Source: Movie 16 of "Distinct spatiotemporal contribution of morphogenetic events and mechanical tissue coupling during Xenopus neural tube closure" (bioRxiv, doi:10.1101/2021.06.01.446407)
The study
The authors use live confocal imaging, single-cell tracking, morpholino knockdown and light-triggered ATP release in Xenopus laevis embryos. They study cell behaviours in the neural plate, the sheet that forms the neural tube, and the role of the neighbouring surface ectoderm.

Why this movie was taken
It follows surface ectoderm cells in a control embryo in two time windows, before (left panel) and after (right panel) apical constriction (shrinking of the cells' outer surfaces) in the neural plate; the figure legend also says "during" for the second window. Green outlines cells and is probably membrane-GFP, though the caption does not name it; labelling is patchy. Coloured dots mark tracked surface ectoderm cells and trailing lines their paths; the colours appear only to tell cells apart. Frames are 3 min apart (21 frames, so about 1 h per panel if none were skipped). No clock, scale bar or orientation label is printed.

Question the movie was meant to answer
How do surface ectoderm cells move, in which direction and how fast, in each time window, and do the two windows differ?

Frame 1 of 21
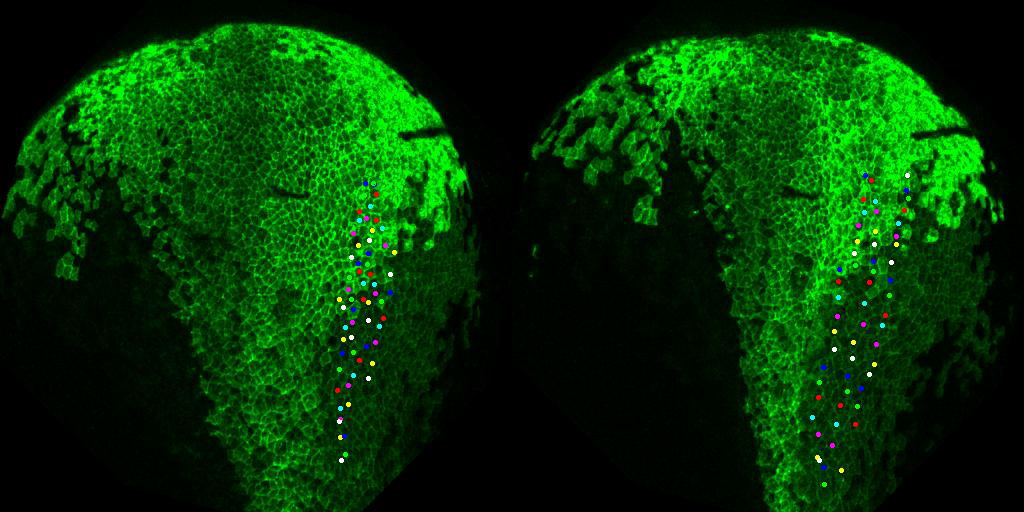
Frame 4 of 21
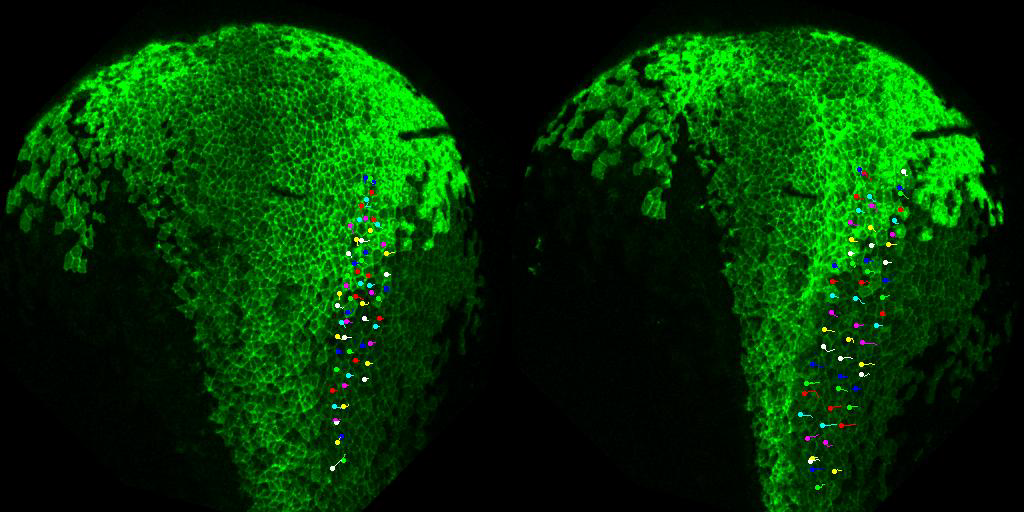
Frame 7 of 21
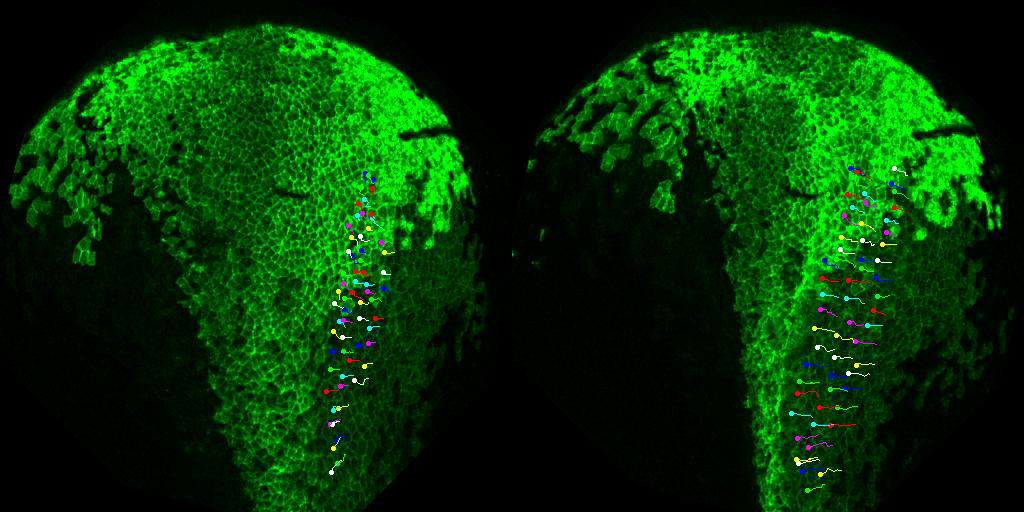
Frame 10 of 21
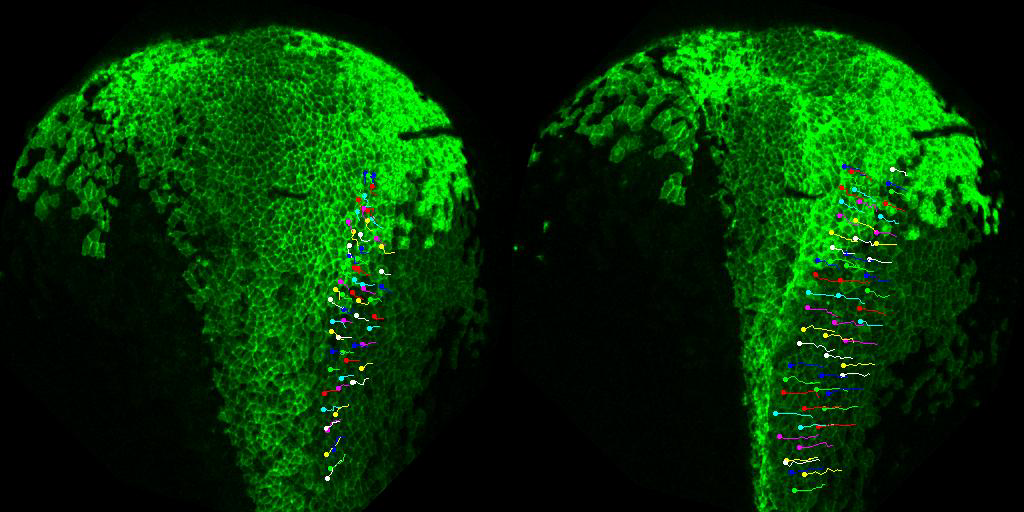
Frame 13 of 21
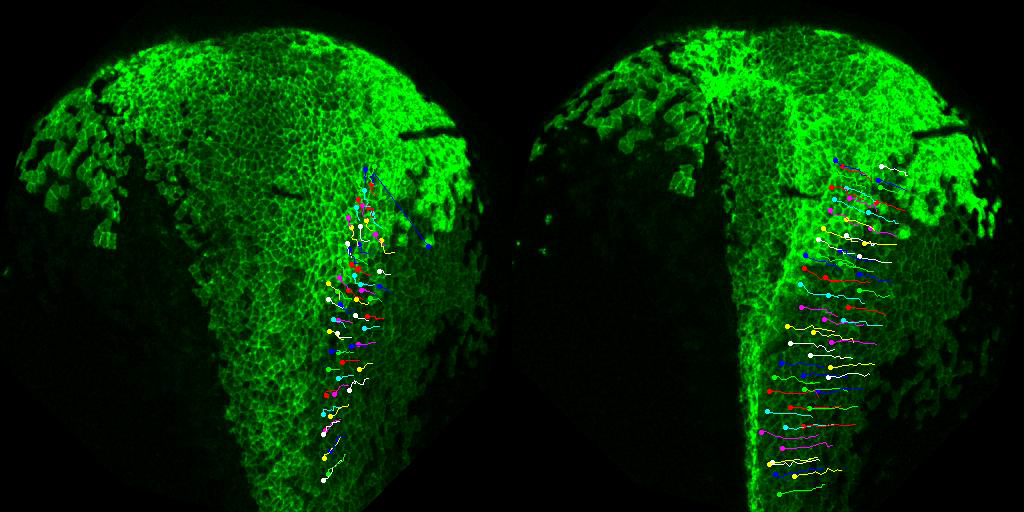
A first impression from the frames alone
The strip between opposite-side ectoderm and plate almost disappears from the surface. Seen: a small labelled ectoderm patch starts well separated from the plate by a dark, unlabelled gap. By frames 19-21 it lies almost against the plate edge. The patch advances roughly twice as far as that edge, so ectoderm and plate edge do not move as one rigid sheet. On the tracked side, inner tracked cells also close on the bright margin. Inference: border cells, possibly neural fold or prospective neural crest, lose visible surface by constricting, tucking into the fold, being covered by ectoderm or leaving the surface. The notes treat ectoderm and plate edge as coupled and do not explain where this tissue goes.

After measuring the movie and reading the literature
Unlabelled gap beside neural plate closes during folding
In one frog embryo, an unlabelled strip between skin cells and the labelled neural plate narrows by about 70% in top view as the plate folds; it is probably mostly plate edge shrinking and tilting, but how it narrows was not tested.

What can be said is limited to one embryo, and the cause of the narrowing in the dark gap was not tested: its cells cannot be segmented and there is no depth information.

What is seen is firm. In the later window the gap between a labelled ectoderm patch and the labelled plate edge falls from 30 to 9 px, while the patch keeps its width and area. In Movie 9, the longer recording of the same embryo, the patch moves about 70 px medially and two plate points near the edge move 14 and 19 px. Ectoderm and plate edge do not move as one rigid sheet here. A thin dark line remains at the end. The gap also narrows in the earlier window, so the process is not confined to apical constriction.

Is a special tissue lost? The plate edge is a ragged labelling boundary with isolated labelled cells inside the gap. On the opposite, labelled side, 17 of 18 plate segments shrink to 0.67 or less of their length, while 24 of 24 segments lateral to the margin keep at least 0.83. The margin was chosen after seeing these values, and only one of the three rows is free of a static dark slit; that row gives 6 of 6 and 8 of 8. Plate beside the gap loses 55-62% in 3 of 3 rows. A strip made mostly of plate would therefore narrow strongly without a special mechanism.

Three results go against a plain match. The gap loses more, 65-72%. On the labelled side the outermost plate segments shrink more than inner ones, 0.45 against 0.60 in the clean row. And if the gap contains some ectoderm, as I infer by eye, its plate part must shrink still more. Tilt at the fold could explain all three, as could stronger constriction at the margin.

Of two independent embryos, Movie 8 agrees by eye, with flow failing at its fold, and Movie 7 does not: a dark strip beside the bright margin persists. Neither gives a reliable measurement in favour.

The paper states that constriction folds the plate and that ectoderm is pulled and stretched. Supplementary Figure 1A shows this same patch reaching the plate edge without comment. The nearest paper is its published version. What is left is one width measurement and an untested hint about the margin. I judge the finding genuine and probably ordinary.

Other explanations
1) Tilt out of view as the larger part of the loss (about 30%, contained in the 70%). For: a fold line forms in Movie 8 and tissue beside it goes out of view; flow fails there, errors up to 50 px. Against as sole cause: small plate cells stay visible in Movie 9. Untested in depth. 2) A plate-margin or border/crest band that loses surface more than the plate (about 17%). For: gap loss exceeds plate loss, and margin segments shrink more than inner segments. Against: 1 embryo, 2 segments per row, tilt at the margin would give the same; no marker. 3) Ectoderm sliding over plate (about 8%). For: patch and plate edge approach. Against: labelled cells inside the gap stay visible until they merge with the edge, and a dark line persists. The paper's deep/superficial tracking does not test this site. 4) Label, focus or contrast artefact (about 5%). Against: patch shape and area are kept and the motion is smooth. For: the boundary is a labelling boundary, and the signal dims slightly over time.

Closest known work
Nearest: PMC9340557 (opened, passages), the published version of the source: same account of late constriction of the plate with ectoderm pulled and stretched. Left as new: only the width measurement of this one gap, and a possible extra loss at the plate margin that is untested. PMC5106510 (opened, passages): vertex model of Xenopus closure with constriction, elongation and deep-cell migration; it defines a gap between lateral boundary cells of the plate, which is not this gap. PMC9010020 (opened, little relevant text returned): Xenopus closure by cell tracking; no passage on the border strip was returned. PMC10733383 and PMC3839891 (abstracts only): apical constriction at plate hinges.

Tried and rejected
Contrast boost of the dark gap: faint blocky texture, not segmentable. Gap along a moving row: real but confounded by the wedge shape, so tissue was followed too. Left-plate and right-side points at the static slit were trapped there (row 205 x 285, 70 to 47 px; a check, row 215). Flow across the Movie 8 fold failed forward-backward checks, used only by eye. Thresholded patch width in Movie 7 depended on threshold. Movies 15 and 21 lack a usable gap. Not run: 3D reslice, curvature correction, border marker (no data).

